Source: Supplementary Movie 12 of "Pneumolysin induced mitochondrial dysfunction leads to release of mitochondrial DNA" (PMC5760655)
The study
The authors expose human alveolar epithelial cells and living human lung tissue to pneumolysin (PLY), a pore-forming toxin of Streptococcus pneumoniae, or to the bacteria, and use live imaging to test what happens to mitochondria.

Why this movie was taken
It tests the state of the mitochondrial permeability transition pore (mPTP) at the higher of two PLY doses, 1.0 µg/ml; companion movies show 0.1 µg/ml and unstimulated cells. The cells are the human line A549, loaded with calcein (green) in the presence of CoCl2, which quenches calcein outside the mitochondria, so that green reports calcein held inside them; a loss of mitochondrial green is read as pore opening. MitoTracker Orange (red) labels mitochondria; green and red overlap as yellow. Grey is the DIC transmitted-light image. Single-panel confocal time-lapse, with a printed clock running from -60 to 800 s; '+ PLY' is printed in the later frames. Scale bar 35 µm.

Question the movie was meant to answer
Does this dose of PLY affect the mPTP, as read from mitochondrial calcein, and if so, when and in which cells?

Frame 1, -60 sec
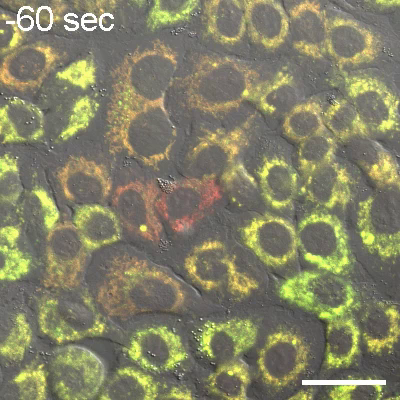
These A549 cells, an alveolar epithelial line, form a nearly continuous layer, each with a mitochondrial network packed around its nucleus. In healthy mitochondria the inner membrane is tightly sealed, which sustains the proton gradient for ATP synthesis and here also traps calcein in the matrix, while cobalt quenches calcein in the cytosol. Sustained mPTP opening would break that seal, so matrix calcein would be lost or quenched. PLY binds membrane cholesterol and assembles into large pores; in other work these admit calcium, and matrix calcium overload is a classic mPTP trigger. The experiment asks whether that chain reaches the mitochondria.

One minute before toxin, most cells hold calcein in the same perinuclear filaments and granules that MitoTracker labels, with dark nuclei, so their pores appear largely closed and cytosolic quenching works. The baseline is uneven, though: calcein dominates in some cells, MitoTracker in others. Of two adjacent central cells, the right one has very little calcein and the left one a dim but scorable amount. They probably loaded poorly or had already lost some; a single frame cannot say, but PLY is not the cause. One rounded cell near the lower edge carries more diffuse calcein and may be stressed or detaching. Each cell must therefore be judged against its own start.

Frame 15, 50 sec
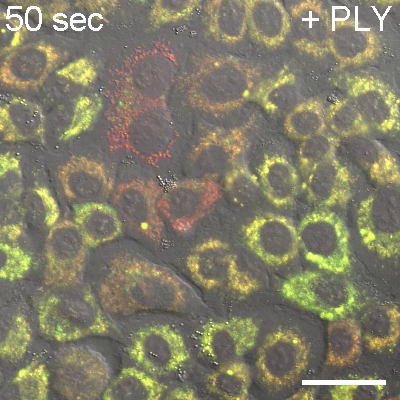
Within a minute of PLY, a few cells lose matrix calcein while most neighbours hold theirs, so permeabilisation has begun cell by cell. Calcein is stable before toxin and still largely retained at 10 s. The large cell or cell pair with two prominent nuclei starts to lose it by 20 s and by 30-40 s has lost it throughout its network, leaving MitoTracker-labelled threads and granules. By 50 s a small cell near the lower right and the rounded cell have lost about half of theirs.

Loss across a whole network within about 30 s fits a cell-wide trigger, probably calcium entering through PLY pores and opening the mPTP. In the companion calcium movie at this dose, Rhod-2 signal rises in nearly every cell within about 10 s. If that holds here, the staggered calcein loss comes less from when calcium arrives than from how much each cell takes in or tolerates. Cobalt reaching the matrix could also contribute: in other work an ionophore that carried cobalt quenched mitochondrial calcein without mPTP opening (PMC5487341). Persistent calcein specks in the large cells lack matching MitoTracker and are probably non-mitochondrial compartments. The two calcein-poor central cells change little so far, confirming that their state predates PLY.

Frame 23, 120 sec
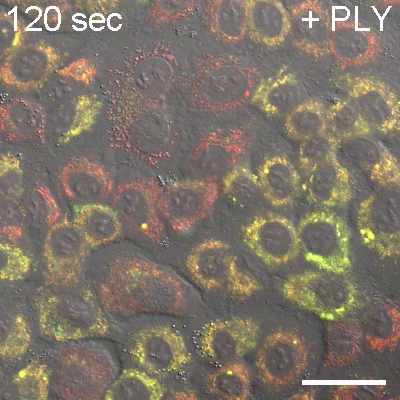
Permeabilisation now spreads through much of the layer, still one cell at a time. By about 80 s the large upper-central cell and the one below it have lost most of their matrix calcein, and the small lower-right and rounded cells have nearly finished. The crescent-shaped cell at left still holds over half its calcein at 60 s and has lost almost all by 110 s, while the cell beside it keeps about half. Cells at the left edge, top and lower right follow, and the left of the two central calcein-poor cells has lost about half of its small store. This patchwork suggests each cell crosses its own threshold, probably of pore load and calcium handling.

Cells that have not switched, including the calcein-rich group at right, dim slowly, to roughly 60-75% of their start by 110 s. Companion unstimulated cells keep about 98% over this time, so bleaching is not the reason; partial leak or gradual cobalt entry after toxin is more likely.

In the first-affected, two-nucleus cell, the MitoTracker threads have become separate, fainter dots. The mitochondria are probably fragmenting, perhaps with swelling, so damage now extends beyond calcein loss.

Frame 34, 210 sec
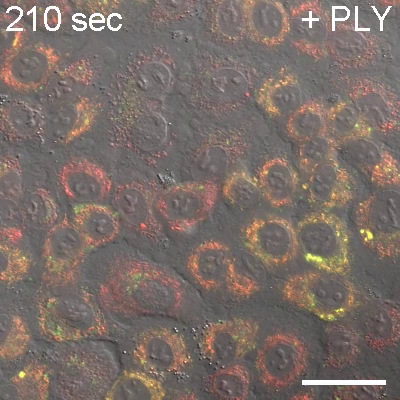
Calcein loss now reaches nearly every cell, at widely differing speeds. In the upper-right cell it is steep: matrix calcein falls from about 60% of its start at 110 s to under 20% by 170 s, leaving MitoTracker in coarse granules. In most remaining cells, including the round cell nearby and the calcein-rich spindle cell at upper left, it drains more slowly while the perinuclear network stays intact. Most of the fall takes about 30 s in the first cell, about 90 s in many and 160 s or more in the slowest, without a clear gap, so steep and slow losses may be ends of one process. Unstimulated cells keep about 97%, which leaves partial or flickering pore opening and cobalt entry as the likely causes. The brightest cell at right still holds clear calcein, partly in dense patches.

Early responders move to a later stage. The large upper-central cell, the one below it and the crescent-shaped cell now lose MitoTracker too, keeping faint dots, and the left cell of the adjacent pair at the top follows after its calcein has gone by about 140 s. This suggests fragmentation and loss of bound dye. It need not time depolarisation, because a related MitoTracker stays bound after potential is lost (PMC11083894), and in the companion TMRE movie about nine in ten cells have lost over half their signal by 210 s. The left central cell also loses its little calcein and its network breaks into faint dots, while the right one's network persists.

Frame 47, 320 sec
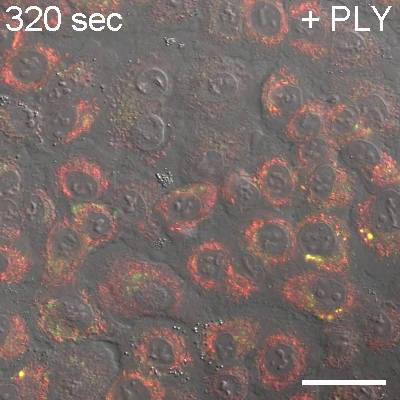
Calcein loss is now nearly layer-wide, as the slower cells finish draining. The small cell left of the right-hand cluster is among the last: its perinuclear ring still holds calcein at 210 s and loses most of the rest by about 270-290 s, then its MitoTracker ring blurs and fades through 320 s. Of the adjacent pair at the top, the left cell is already reduced to faint granules while its partner keeps a strong MitoTracker network, so contact does not synchronise them.

Most other cells, including the formerly calcein-rich right-hand group and the upper-left spindle cell, drain together but retain MitoTracker. Unstimulated cells keep nearly all their calcein over the same time, so this drainage follows the toxin and is not bleaching. Brief or partial pore openings could explain it, but so could cobalt entry. Retained MitoTracker does not show that potential is kept, because related dyes stay bound to mitochondrial proteins. Bright calcein patches at right drain more slowly than their surroundings.

In the large early responders, MitoTracker fades further and some nuclei look smaller, probably reflecting advancing injury. One MitoTracker-positive cell at upper right begins to show a clear, smooth-edged rim from about 270 s, probably swelling or a membrane bleb.

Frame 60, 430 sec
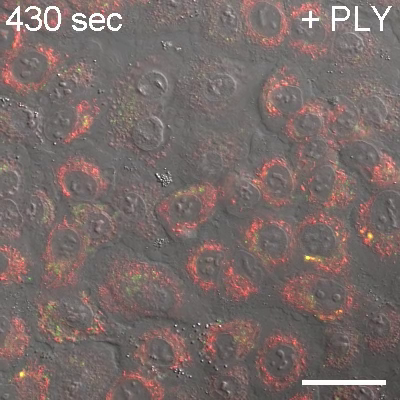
Mass calcein loss is largely over; what continues is a slow trickle of cells losing their MitoTracker networks. The clearest is the upper-right cell of the touching pair left of centre: its perinuclear ring is distinct at 320 s, dims from about 340-350 s and is mostly faint granules by 430 s. Its calcein had already drained gradually, so slow decline did not mean lasting protection. Its partner keeps its network despite the contact, again pointing to a threshold within each cell. The small cell left of the right-hand cluster also loses most of what remained of its ring by about 370 s.

These late losses probably mark swelling, rupture or release of bound dye, not the moment of depolarisation: companion cells at this dose have mostly lost TMRE minutes earlier. That comparison is across separate cells, and TMRE also falls when the plasma membrane depolarises.

Most late cells, including the right-hand group, still retain MitoTracker, so calcein loss and MitoTracker loss remain separable. The bright calcein patches at right shrink and dim, so those compartments are not fully protected from cobalt or leakage. The large early responders change little, having probably reached a late stage of injury.

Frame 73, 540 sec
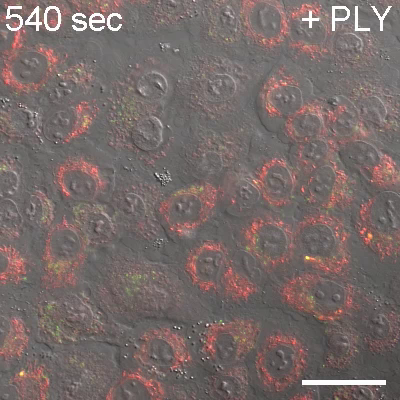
Two more cells lose their MitoTracker networks, at different speeds, while most of the late cells hold. The large oval cell in the lower left part of the field goes first. Its MitoTracker granules are still distinct at 440 s, clearly fainter by 490 s and nearly gone by 540 s, leaving small, dispersed dots. The neighbouring cell below and to its left still holds MitoTracker granules around its nucleus at 500 s but has lost most of that signal by 540 s. Bound dye is probably escaping from swollen or ruptured mitochondria, perhaps after calcium load or energy deficit passed a limit. Depolarisation may have come earlier, since most companion cells lose TMRE within about two to three minutes of this dose.

Calcein specks survive this loss in both cells, supporting the idea that they lie in non-mitochondrial compartments and do not report a closed mPTP.

The elongated cell nearby and most of the right-hand group keep their MitoTracker networks, so minutes of shared toxin exposure have not synchronised the layer. Bleaching cannot explain such cell-specific drops. The remaining bright calcein patches at right dim further, adding little about the mPTP.

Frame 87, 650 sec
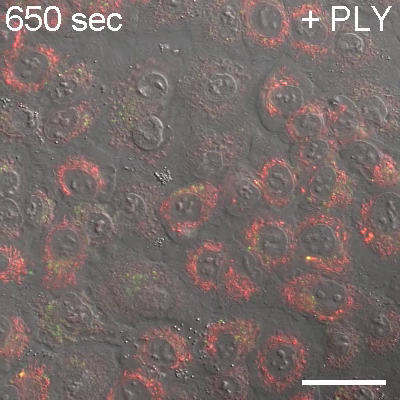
One more late cell loses its mitochondrial network while most of the others hold. The spindle-shaped cell at upper left still has a strong MitoTracker-labelled mass beside its nucleus at 550 s. The label fades clearly by 580-590 s and is reduced to sparse, faint granules by about 610 s, with little further change. Its mitochondria break down almost together, as one cell-wide event after a long delay, probably by swelling or rupture that releases bound dye; potential may have been lost well before. Most of its calcein had drained minutes earlier, so this collapse says little about when its mPTP opened. The calcein specks beside its nucleus outlast the MitoTracker loss, as in earlier cells.

Nearby MitoTracker-positive cells and most of the right-hand group keep their networks, which argues against bleaching and fits differing pore load or repair. At the right edge, one bright patch finishes losing its calcein, from about a tenth of its start at 540 s to a few per cent, but stays MitoTracker-positive. That patch may therefore include mitochondria or MitoTracker-binding debris, and not just a cobalt-excluding compartment. The early responders look unchanged.

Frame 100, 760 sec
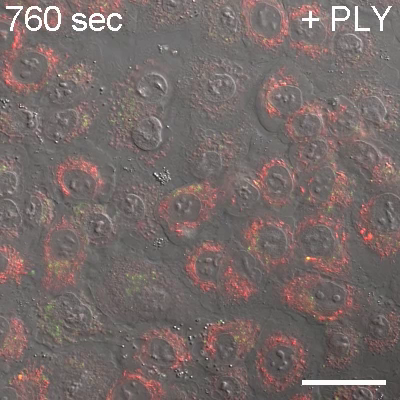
One more late cell loses its mitochondrial network, and the rest of the layer is nearly static. In the right-hand group, the cell whose compact MitoTracker-labelled mass lies to one side of its nucleus still shows that mass at 700 s, though it is already dimming. It weakens further by 730-740 s and is reduced to fine, faint granules by 760 s. Its mitochondria probably swell or rupture and release bound dye, more than ten minutes after toxin. A few calcein specks remain among the granules, as in earlier cells, so they are poor evidence of a closed mPTP.

Its neighbours, including the two large cells below it, keep their perinuclear MitoTracker networks although almost all their matrix calcein is gone. Their mitochondria therefore keep their arrangement and bound dye, but not necessarily their potential: in the companion TMRE movie at this dose, over 95% of cells have lost more than half their signal long before this time, while unstimulated cells keep theirs. The calcein loss in these cells fits partial or brief pore opening, but equally calcein quenching by cobalt. The early responders show no recovery of either label.

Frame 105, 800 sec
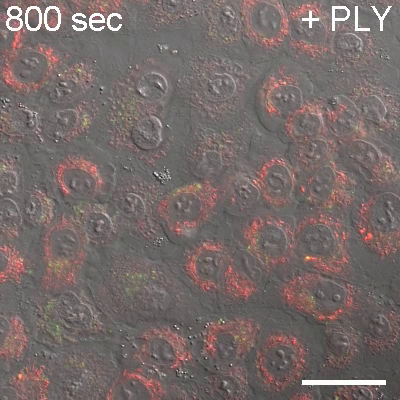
No further cell visibly loses its network in these last 40 s, so the layer ends as two nearly stable populations. Early and late responders keep only faint MitoTracker granules, with no recovery, while roughly half the cells, including most of the right-hand group, retain perinuclear networks almost emptied of matrix calcein. Cells that lost calcein fastest almost all lost their networks, whereas most slow cells kept them, so speed of calcein loss broadly tracks later damage.

For the question asked, this dose is followed by calcein loss in nearly every cell that had loaded. It starts within a minute in a few cells and is largely complete by about 430 s. Unstimulated cells keep nearly all their calcein to 800 s, so both steep and gradual losses follow the toxin and are not bleaching. The steep, cell-by-cell losses are the best evidence for mPTP opening, probably driven by calcium entering through PLY pores, but cobalt entry could contribute throughout. The persisting networks do not show that potential survived, since MitoTracker can stay bound. An mPTP inhibitor such as cyclosporin A, or a cobalt-free readout, would help separate these routes.

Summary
PLY forms pores in the plasma membrane of these A549 cells, probably letting calcium in: in the companion calcium movie at this dose Rhod-2 rises in nearly every cell within about 10 s. In other work, calcium overload of the matrix opens the mPTP. At -60 s most cells hold calcein and MitoTracker together in perinuclear networks, although two central cells are already calcein-poor. The large two-nucleus cell loses calcein at 20-40 s and a few others by about 50 s; by 120 s many more have lost it, beside neighbours that retain it. Other cells drain more gradually, and by about 430 s nearly all calcein has gone, apart from specks that are probably largely non-mitochondrial. Early responders also lose MitoTracker, leaving faint granules, which suggests fragmentation and loss of bound dye. Later cells follow singly, including the spindle-shaped cell at upper left by about 610 s and a right-hand cell at about 760 s. At 800 s roughly half the cells keep MitoTracker networks, which does not prove they keep potential, and the other cells show no recovery. Each cell probably reaches its own threshold of pore load, calcium handling and repair.

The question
Largely yes by this assay, though the mechanism is not proven. PLY at 1.0 µg/ml is followed by loss of mitochondrial calcein in nearly every cell that had loaded, so by the assay's reading the mPTP opens across the layer. Loss starts at 20-50 s in a few cells, is widespread but patchy at 120 s, and is nearly complete at 430 s. Unstimulated cells keep nearly all their calcein to 800 s, which rules out bleaching as the main cause, and 0.1 µg/ml gives a much slower loss of roughly half, so the effect depends on toxin and dose. The steep losses between 20 and 170 s, beside cells still holding calcein, are the best evidence, but fall times form a continuum from about 30 s to over 200 s. PLY-driven cobalt entry could contribute to any of them; in other work a cobalt-carrying ionophore quenched mitochondrial calcein without mPTP opening (PMC5487341). Only the right one of the two calcein-poor cells is too dim to score well. The movie shows neither calcium nor mPTP dependence; an mPTP inhibitor is needed.

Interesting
Nuclei shrink in early responders. In the two-nucleus cell they narrow by roughly a third, from about 18 to 13 µm, between -60 and 430 s, with sharper outlines. This could mean nuclear condensation or ionic and osmotic collapse. I am fairly sure of the shrinkage, though focus may contribute, but not of its cause. Three-dimensional nuclear imaging, with calcium or osmolarity altered, would test it.

MitoTracker loss is separable from calcein loss and delayed by minutes in some cells, yet the two are linked: of the 16 cells with the fastest calcein loss, 15 ended with their networks gone, while most slow cells kept them. In the companion TMRE movie at this dose about nine in ten cells lose over half their signal by 210 s, so late MitoTracker loss probably marks a second step after depolarisation, perhaps swelling or rupture. I am confident of the timing and less so of the cause; TMRE also falls when the plasma membrane depolarises. TMRM with calcium, ATP and matrix-protein sensors in the same cells, with and without cyclosporin A, would test it.

A clear, smooth-edged rim grows around the upper-right cell with an intact MitoTracker network from about 270 s. Smaller rims appear beside the lone ring-shaped network cell at left and the right-hand central cell from about 380 s, both also MitoTracker-positive. They could be membrane blebs or swelling, possibly ones that sequester PLY pores and aid survival. This is tentative and rests on three cells. Labelled PLY with a membrane dye and an annexin reporter would test it.

